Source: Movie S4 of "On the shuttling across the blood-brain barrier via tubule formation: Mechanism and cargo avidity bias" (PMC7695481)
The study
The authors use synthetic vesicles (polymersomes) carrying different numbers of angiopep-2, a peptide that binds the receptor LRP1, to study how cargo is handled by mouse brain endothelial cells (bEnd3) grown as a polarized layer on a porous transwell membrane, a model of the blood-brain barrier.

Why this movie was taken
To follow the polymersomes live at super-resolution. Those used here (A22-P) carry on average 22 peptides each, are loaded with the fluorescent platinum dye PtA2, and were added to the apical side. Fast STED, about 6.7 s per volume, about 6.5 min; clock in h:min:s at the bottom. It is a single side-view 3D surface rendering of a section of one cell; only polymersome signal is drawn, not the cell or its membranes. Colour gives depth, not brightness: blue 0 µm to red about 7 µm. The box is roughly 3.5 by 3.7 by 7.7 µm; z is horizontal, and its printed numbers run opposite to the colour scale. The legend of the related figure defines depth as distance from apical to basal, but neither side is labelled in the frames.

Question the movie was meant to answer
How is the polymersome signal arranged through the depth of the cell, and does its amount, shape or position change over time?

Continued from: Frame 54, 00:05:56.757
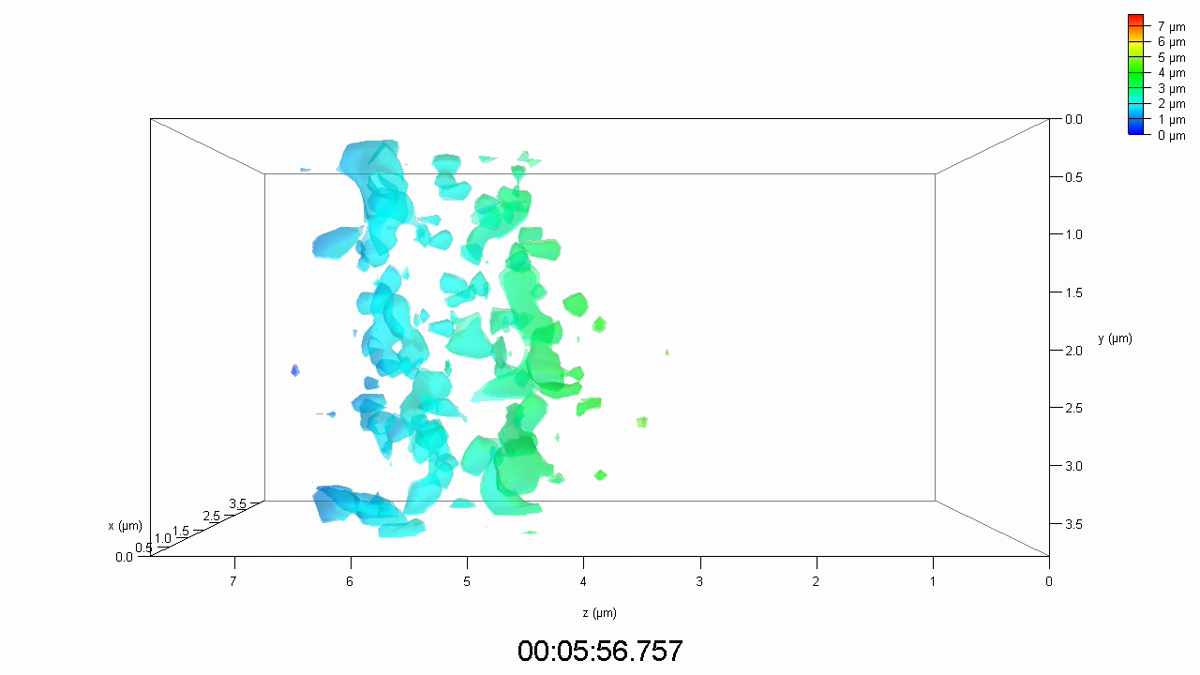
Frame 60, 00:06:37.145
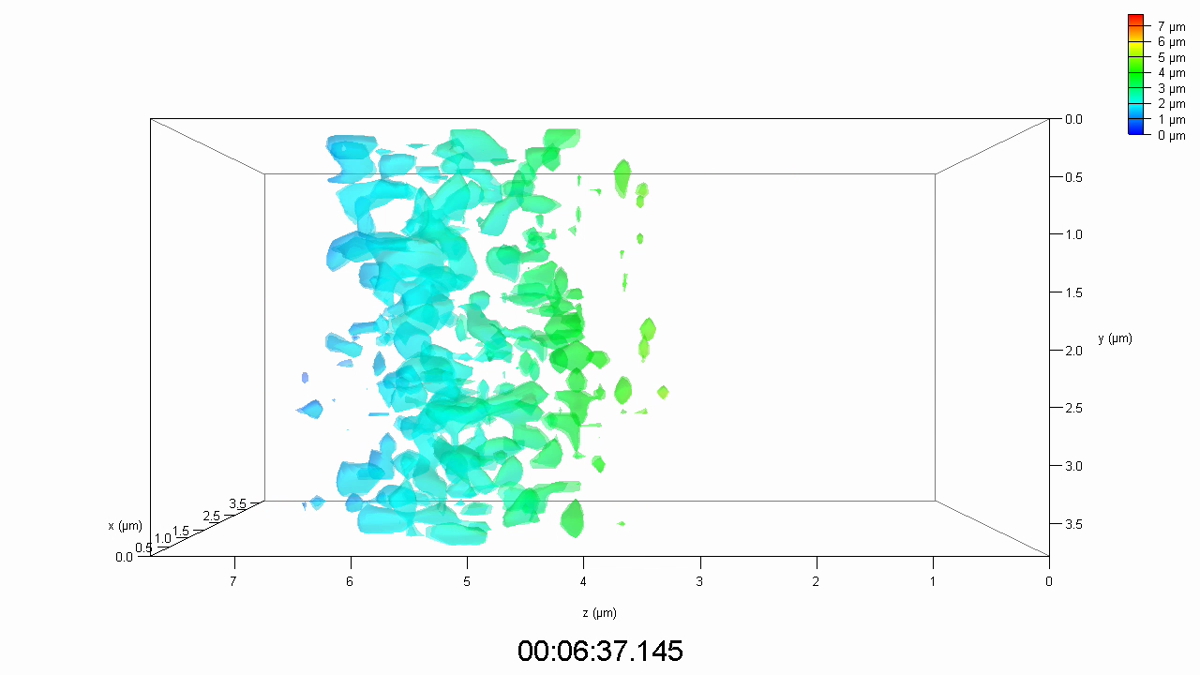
The endothelial cell ends the recording still loaded with cargo. Both layers thin to scattered bodies at 6:03-6:10, re-form by 6:16, and become dense on both sides at 6:30 with a sparser middle, as in earlier cycles dominated by detection swings.

The final volume differs. Both layers lose about a quarter of their coverage and break up, yet the middle stays as full as it was, so the gap blurs without gaining cargo. A uniform fall in detection should empty the middle first. Polymersomes may have redistributed locally in vesicles or short tubules; a focus shift or noise could mimic this, and none can be traced.

The corner zone survives the minimum and is large at 6:30, but only separate bodies lie there at 6:37. From below it has been a changing group of bodies all along, so this is a looser arrangement of the same zone and not clear evidence that a carrier dispersed.

Overall, the two-layer tendency and variable links recur without one-way transfer or steady decline. The layers do end about 0.2–0.3 µm shallower than in the first two minutes, both together, which suggests drift or cell movement. Tubular carriers remain plausible; net crossing is not shown.

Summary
Brain endothelial cells block leakage between cells, so large cargo must cross through the cell body. From other work, LRP1 carries ligands inward; very avid cargo tends toward endosomes and lysosomes, while mid-avidity cargo crosses in syndapin-2 tubules (PMC8882007). About 22 angiopep-2 peptides let one polymersome engage several receptors.

The section was already loaded at 0:00, so uptake was not filmed. Polymersome signal lay mainly at 1.3–4.5 µm depth and repeatedly resolved into two layers, near 1.7–2.8 and 3–4 µm early (0:13, 1:20) and 1.4–2.6 and 2.8–3.6 µm late (5:09). Drawn signal swung widely: it fell to about 3% of the opening area at 0:47, spanned the band at 1:07, fell at 2:28 and 3:28–3:42, and regained the opening coverage at 4:49. Swings usually lasted two or three volumes. Both layers rose and fell together, probably mostly through detection swings. The middle gained bodies at 2:55 and stayed full at 6:37 while the layers loosened. Substantial cargo remained at 6:37, without visible one-way transfer.

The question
Partly answered. Cargo is arranged as a perforated, sometimes continuous mass with two denser layers and a sparser middle (1:20, 5:09; continuous at 4:49). Its drawn amount fluctuates without steady decline, although the deep outliers at 0:00 never return in equal number. Layer order stays fixed. Both layers drift together about 0.2–0.3 µm shallower over the recording, which suggests focus drift or cell movement, not transport. Individual bodies do not persist: their fine outlines are hardly more alike after 6.7 s than after one or two minutes, so cargo moves farther than a body's width (about 0.2 µm) between volumes or noise redraws it. A changing threshold on fixed objects cannot explain that, and shapes seen in one volume cannot identify tubules. Signal spanning the depth is compatible with tubular carriers, but crowded vesicles also fit. Direction, apical and basal faces, and net crossing are not shown.

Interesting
1. The two cargo layers persist, roughly 1.2 µm apart, although the bodies composing them change every volume. They could be polymersomes gathered near opposite faces of a thin cell, or cargo above and below an organelle. The pattern is fairly certain, its identity is not. Labelling the membrane, the nucleus and LRP1 would test this.

2. The middle can be relatively full while the layers loosen or stay patchy (1:40, 2:55, 5:16, 6:37), so it does not just follow overall signal. Short-lived tubules, local vesicle exchange or noise could explain this. Confidence is low. Faster imaging, fixed-cell controls to measure how much outlines change without movement, and depletion of syndapin-2 would test it; electron microscopy would distinguish tubules from clusters.

3. A shallow corner stayed cargo-rich through repeated minima. From below it is not one structure but a changing row of bodies over about 1–2 µm of the section's edge. It is probably a zone of crowded cargo; its persistence is moderately certain, its identity is not. Co-imaging EEA1, Rab11 and LAMP1, with a stable reference dye to correct detection swings, would help.

